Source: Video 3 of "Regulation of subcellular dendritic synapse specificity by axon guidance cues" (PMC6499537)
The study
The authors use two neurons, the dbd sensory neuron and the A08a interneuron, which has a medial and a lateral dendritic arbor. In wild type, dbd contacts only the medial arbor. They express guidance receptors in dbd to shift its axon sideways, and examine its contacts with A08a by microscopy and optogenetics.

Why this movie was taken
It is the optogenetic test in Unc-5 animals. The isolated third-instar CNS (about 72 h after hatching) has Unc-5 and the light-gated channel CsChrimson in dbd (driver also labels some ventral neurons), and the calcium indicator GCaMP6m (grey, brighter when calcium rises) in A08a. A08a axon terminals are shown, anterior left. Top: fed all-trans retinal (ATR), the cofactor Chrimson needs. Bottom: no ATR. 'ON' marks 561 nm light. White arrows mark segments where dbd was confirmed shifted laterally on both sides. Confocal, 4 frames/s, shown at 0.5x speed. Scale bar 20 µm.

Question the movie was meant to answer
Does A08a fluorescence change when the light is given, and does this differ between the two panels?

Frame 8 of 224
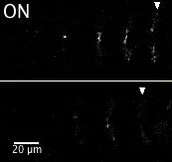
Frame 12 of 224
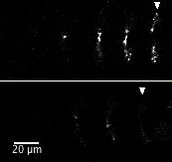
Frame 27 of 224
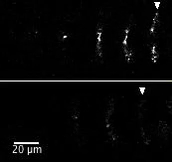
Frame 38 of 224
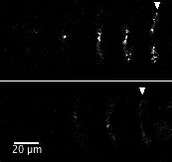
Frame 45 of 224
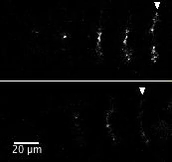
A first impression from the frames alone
Calcium floor left after the first pulse grows from the front band to the arrowed segment. Seen: before the first light, the three bands are similarly dim. Just before pulses 2 and 3 and at the end (frames 83, 158, 222), the front band is back near its start, the neighbouring segment keeps about a third more, and the arrowed segment is almost twice its start. The floor is set after pulse 1 and hardly grows with pulses 2 and 3, so it behaves more like a switched state than a sum of leftovers. Inference: segments may differ in resting calcium after activation, through stronger or less inhibited drive, weak tonic CsChrimson opening by the imaging light, or slower extrusion. Lateral displacement of dbd could be a cause, but the arrowed segment is also the most posterior one seen, and position and displacement are confounded here. A slow focal tilt bringing posterior boutons into focus is the main technical rival, since those boutons also look crisper later.

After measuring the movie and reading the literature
Imaging light probably lifts the resting signal
After the first light pulse the nerve endings in this one fly preparation do settle at a brighter resting level, most in the rearmost segment, but in most retinal-fed bands the signal was already climbing before any pulse, and the likeliest cause is the blue imaging light weakly opening the light-gated channel, as the authors suggest.

What cannot be tested comes first. There is no ATR recording without pulses, no inert marker in A08a and no long dark interval, so the cause of the floor is inferred.

The brightness pattern is real, in one preparation. After collapsing repeated frames to 60 images, the levels before pulses 2 and 3 and at the end are about 1.1-1.2 times the start in A3, 1.3 in A4 and 1.7-2.0 in the arrowed A5, with no build-up. Both halves of A5 share it. Sharpness and position are stable, which speaks against a focus tilt. The size of the ratios, but not their order, depends on an unknown display black level.

The claim that pulse 1 sets the floor is weak, because the reference was already moving. From image 1 to image 3, before any pulse response, the rise exceeds every one of 40 later between-pulse changes in 6 of 9 +ATR bands from two preparations, and in 0 of 8 -ATR bands. A strict z test passes in only 3 of 9. The paper's plots show the same thing more widely: +ATR traces start below zero and climb before the first pulse in lacZ and Unc-5, with and without TTX, with no shared climb in the 10 no-Gal4 traces. The authors report raised +ATR baselines and blame weak opening of Chrimson by the 488 nm beam. I take this as the main cause (0.7).

Several measurements go against a simple version. A5 made 77% of its climb after image 3, so leftover pulse calcium may matter there. Across bands, the climb does not predict the floor when the shared starting image is removed (rho 0.17). In Video 2 the level sinks between pre-pulse 2 and the end in 5 of 5 bands. One -ATR band sits at 1.40-1.46, so spontaneous shifts of A4's size occur without the channel working.

The gradient does not repeat: in Video 2, with dbd unshifted, the rearmost band ends at 0.97 and a middle band at 1.56. Nothing ties the A5 level to lateral innervation, and position and displacement cannot be separated in one segment.

A practical consequence for this movie: the first F0 is low, so A5's apparent response is 1.55 for pulse 1 and 0.38 and 0.60 for pulses 2 and 3, with similar peaks. I did not measure how this affects the published averages; the +ATR versus -ATR contrast in this movie is plain either way.

Verdict: real, with the raised baseline already reported and plotted by the source; the segment order is a single case of low interest.

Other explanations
1. Leftover pulse calcium or slow extrusion: 0.12 as main cause. For: A5 made most of its climb after pulse 1; decays in A5 are slow and poorly constrained (fitted floors 0.4-2.0). Against: no summation, and A5 is lower before pulse 3 than before pulse 2 (z -5.2).
2. Spontaneous activity: 0.07. For: -ATR band of Video 2 at 1.40-1.46x; in Video 4 three of five bands stay above 1.7x at three later points from 5-10% of starts (time base not matched). Against: start dip persists in TTX plots.
3. Switched state set by pulse 1: 0.06. For: flat floor over pulses 2 and 3 in Video 3. Against: climb begins before pulse 1; Video 2 levels fall in 5 of 5 bands.
4. Displacement of dbd: 0.03. For: the arrowed band has the largest floor, 1 of 1. Against: unshifted Video 2 bands reach 1.33-2.05x before pulse 2; lacZ and Unc-5 plots look alike. Position and displacement cannot be separated.
5. Focus tilt: 0.02. Against: stable sharpness, position and pattern. An inert marker would be needed to exclude it.

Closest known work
PMC6499537 (source, opened): nearest result; same raised +ATR baseline and same cause proposed. Left over: the order A5 > A4 > A3 in one preparation, and that the climb is caught before pulse 1. PMC8313717 (opened, abstract passage only): all opsins are blue-light sensitive; a general point. PMC12640144 (search abstract only): imaging light activating red-light actuators during GCaMP imaging; two-photon, ChRmine. PMC3943671 (id recalled for Klapoetke 2014): could not be opened. PMC10410283 (opened in part): larval proprioceptor synapse map, no floors in the passages read. PMC4559423 (search abstract only): wave-active premotor interneurons.

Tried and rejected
Repeated frames collapsed before statistics. Drift, sharpness, black level and left/right halves checked. About 5 or fewer clipped pixels per band per image, mostly at peaks. Tests that came out against or weak: climb does not predict floor across 9 bands (rho 0.17); strict z test passes in 3 of 9 bands; Video 2 levels fall in 5 of 5 bands. The first noise estimate, from the last 10 images, gave higher z for A5 (3.3) than the robust one (2.2). Free-asymptote fits were too loose in A5 to separate a floor from a slow tail. Displacement at matched position could not be tested.

